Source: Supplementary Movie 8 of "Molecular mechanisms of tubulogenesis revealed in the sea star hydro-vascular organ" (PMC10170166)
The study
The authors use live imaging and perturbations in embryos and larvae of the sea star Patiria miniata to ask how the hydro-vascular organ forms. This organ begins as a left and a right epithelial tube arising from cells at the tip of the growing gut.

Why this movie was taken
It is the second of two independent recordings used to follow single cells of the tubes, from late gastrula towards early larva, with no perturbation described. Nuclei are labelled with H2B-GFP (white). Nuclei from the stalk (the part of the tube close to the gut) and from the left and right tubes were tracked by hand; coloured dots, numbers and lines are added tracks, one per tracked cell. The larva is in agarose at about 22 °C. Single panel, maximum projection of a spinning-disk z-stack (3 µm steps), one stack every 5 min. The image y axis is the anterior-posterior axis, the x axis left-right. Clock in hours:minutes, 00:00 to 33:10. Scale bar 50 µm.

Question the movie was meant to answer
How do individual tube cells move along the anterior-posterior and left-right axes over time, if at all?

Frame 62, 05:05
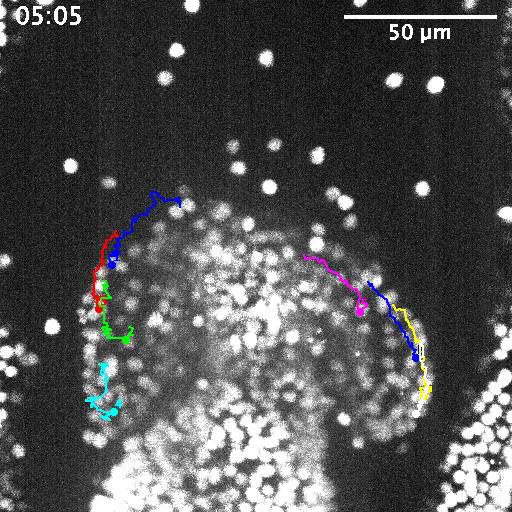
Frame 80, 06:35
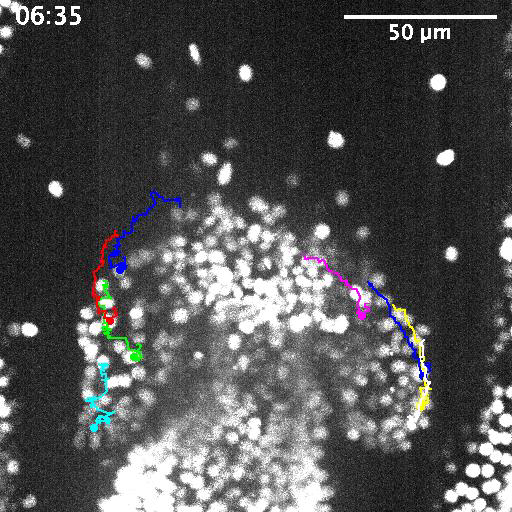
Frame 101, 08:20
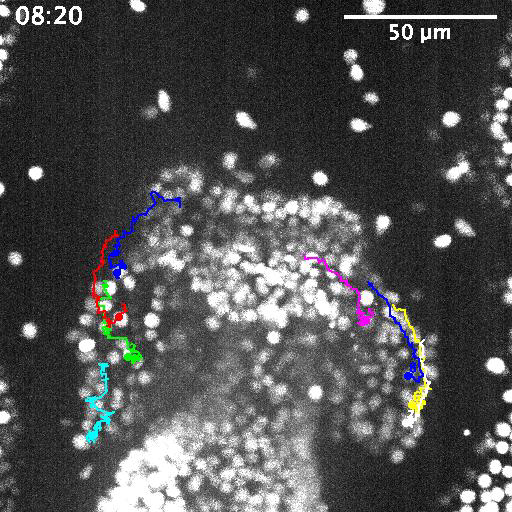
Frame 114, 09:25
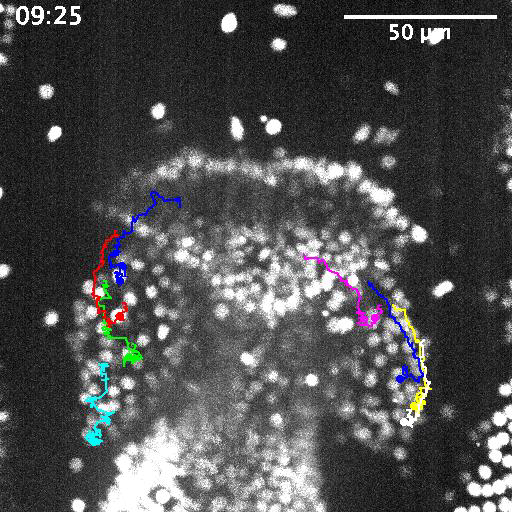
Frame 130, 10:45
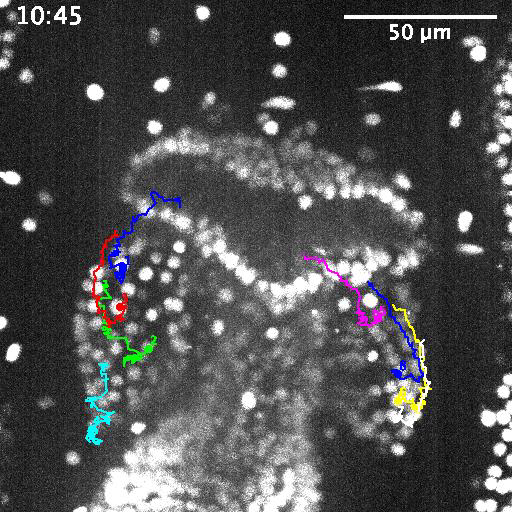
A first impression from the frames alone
Cells exchange lead at the tube end, and the former leader curls onto the medial side. Seen: cell 7 is ahead of cell 6 at 05:05. Cell 7 then curves medially around the end (14:50-18:50), and cell 6 ends further posterior at 33:10, about 54 µm behind its start. Inference: the tip may be a region cells pass through, with outer-wall cells turning onto the inner wall, not a fixed leader group. Local intercalation could give the same projected order.

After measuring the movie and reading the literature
Two tube cells reorder without changing leader
In one sea star larva two cells near, but not at, the end of a growing tube change front-to-back order by about one nucleus width in the last two hours, which fits ordinary local mixing and a probable cell division better than a change of leader.

What cannot be tested comes first. The movie is a projection, so depth and the inner or outer wall are unknown, and no terminal nucleus was tracked. The finding rests on one pair of cells in one larva.

Positions are partly as the reader said. Cell 7 is level with or ahead of cell 6 in 16 of 19 sampled frames, by 6-7 µm until 12:20 and by a few µm or less afterwards. Cell 6 is the more posterior only from 31:15, by up to 6 µm, about one nucleus (dots read). This is twelve hours after cell 7's medial turn, so the two events are not one exchange. Cell 7 reaches 18 µm medial of cell 6 at 20:15 but ends within 6 µm. Cell 6 ends about 54 µm behind its start.

I tested whether tube tilt makes the reversal. With a fitted tube axis it vanishes at 31:15 but survives at 32:15 and 33:05. This went against a pure projection account; the axis is crude.

"Leader" is not supported. Other tube nuclei lie beyond both cells in all 15 frames viewed closely between 02:25 and 29:05. My automatic count agreed but failed its control outside the tube, so I dropped it. In the last half hour only a faint nucleus lies beyond, and cell 6 may then be near the true end.

The identity of cell 6 is in doubt. Near 12:30 its nucleus becomes a bar, two bodies separate, and the dot jumps about 4 µm from an empty gap onto one of them. I infer a division from shape; a tracking error is possible. A second jump follows at frames 167-168.

In larva 1, Movie 7 shows cell 1 moving medially with a brief order change that reverts; in Movie 6 cells 7 and 8 move medially and cell 9 stays near the end with one excursion. Over three movies, 4 of 8 near-end cells move clearly medially, 2 late or briefly, and 2 do not, one of them going laterally. Movie 5 tracks stalk cells only.

The paper describes a second phase of mostly left-right movement, prints both orders of 6 and 7 in Supplementary Fig. 2b, and shows divisions in the tubes. Overtaking at tips is known in endothelial sprouts and exchange in the ureteric bud.

I conclude: ordinary local mixing plus a probable division (0.65). Flow through the tip is not excluded, but no measurement here shows it.

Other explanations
1. The tip is a region cells pass through, from outer to inner wall (reader's idea). For: cell 7 goes lateral to medial; cell 6 may approach the end late. Against: neither is terminal while the turn happens; cell 7 comes back; Movie 6 cell 9 stays among the most posterior tracked cells from about 10 h to 41 h, with one medial excursion near 18 h. Decisive 3D test cannot be run. Probability 0.12. 
2. Tracking artefact: dot 6 passed to another nucleus at frame 153 or 168. For: two jumps of about 4 µm, one from an empty gap. Against: the body it lands on is a plausible daughter. As whole cause 0.15. 
3. Tilt, bending or rotation of the tube alone. For: it removes the reversal at 31:15. Against: reversal remains at 32:15 and 33:05 after axis fitting; rotation in depth is untested. Probability 0.08.

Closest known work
Nearest: PMC10170166 (opened; source): same tracks, medial phase-2 movement reported, final order printed. What is left is only the remark that one pair swaps order late. 
PMC6594931 (opened): endothelial sprouts with overtaking at the tip and U-turns; there real tip cells are replaced several times in 36 h, not shown here. 
PMC4760680 (opened): ureteric bud cells exchange positions, leave the tip, and disperse at mitosis; here no tip exit is shown. 
PMC4251826 (opened): fly renal tubule, circumferential intercalation directed by a specific tip pair. 
PMC9001670 (opened): sea cucumber hydrocoel lobes, possible radial intercalation, no live tracking in the passages read. 
PMC4654812 (not opened, abstract): models where tip overtaking is a side effect of sprouting.

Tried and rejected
Two automatic dot trackers lost the yellow dot or jumped to old lines; not used. The blob count beyond the cells failed its control (1-11 blobs outside the tube) and is no longer used as evidence; direct viewing is. A wandering cell at frame 340 was first misread as dot 7; corrected in a check. The fitted axis has a 5-95% range of roughly 20-30 degrees in many frames, so it is only a rough test; it went partly against my reading, as the late reversal survived it. The final position of dot 7 is uncertain because it lies on its own thick track. Searches found no echinoderm tip-exchange study; limited, not proof of absence.

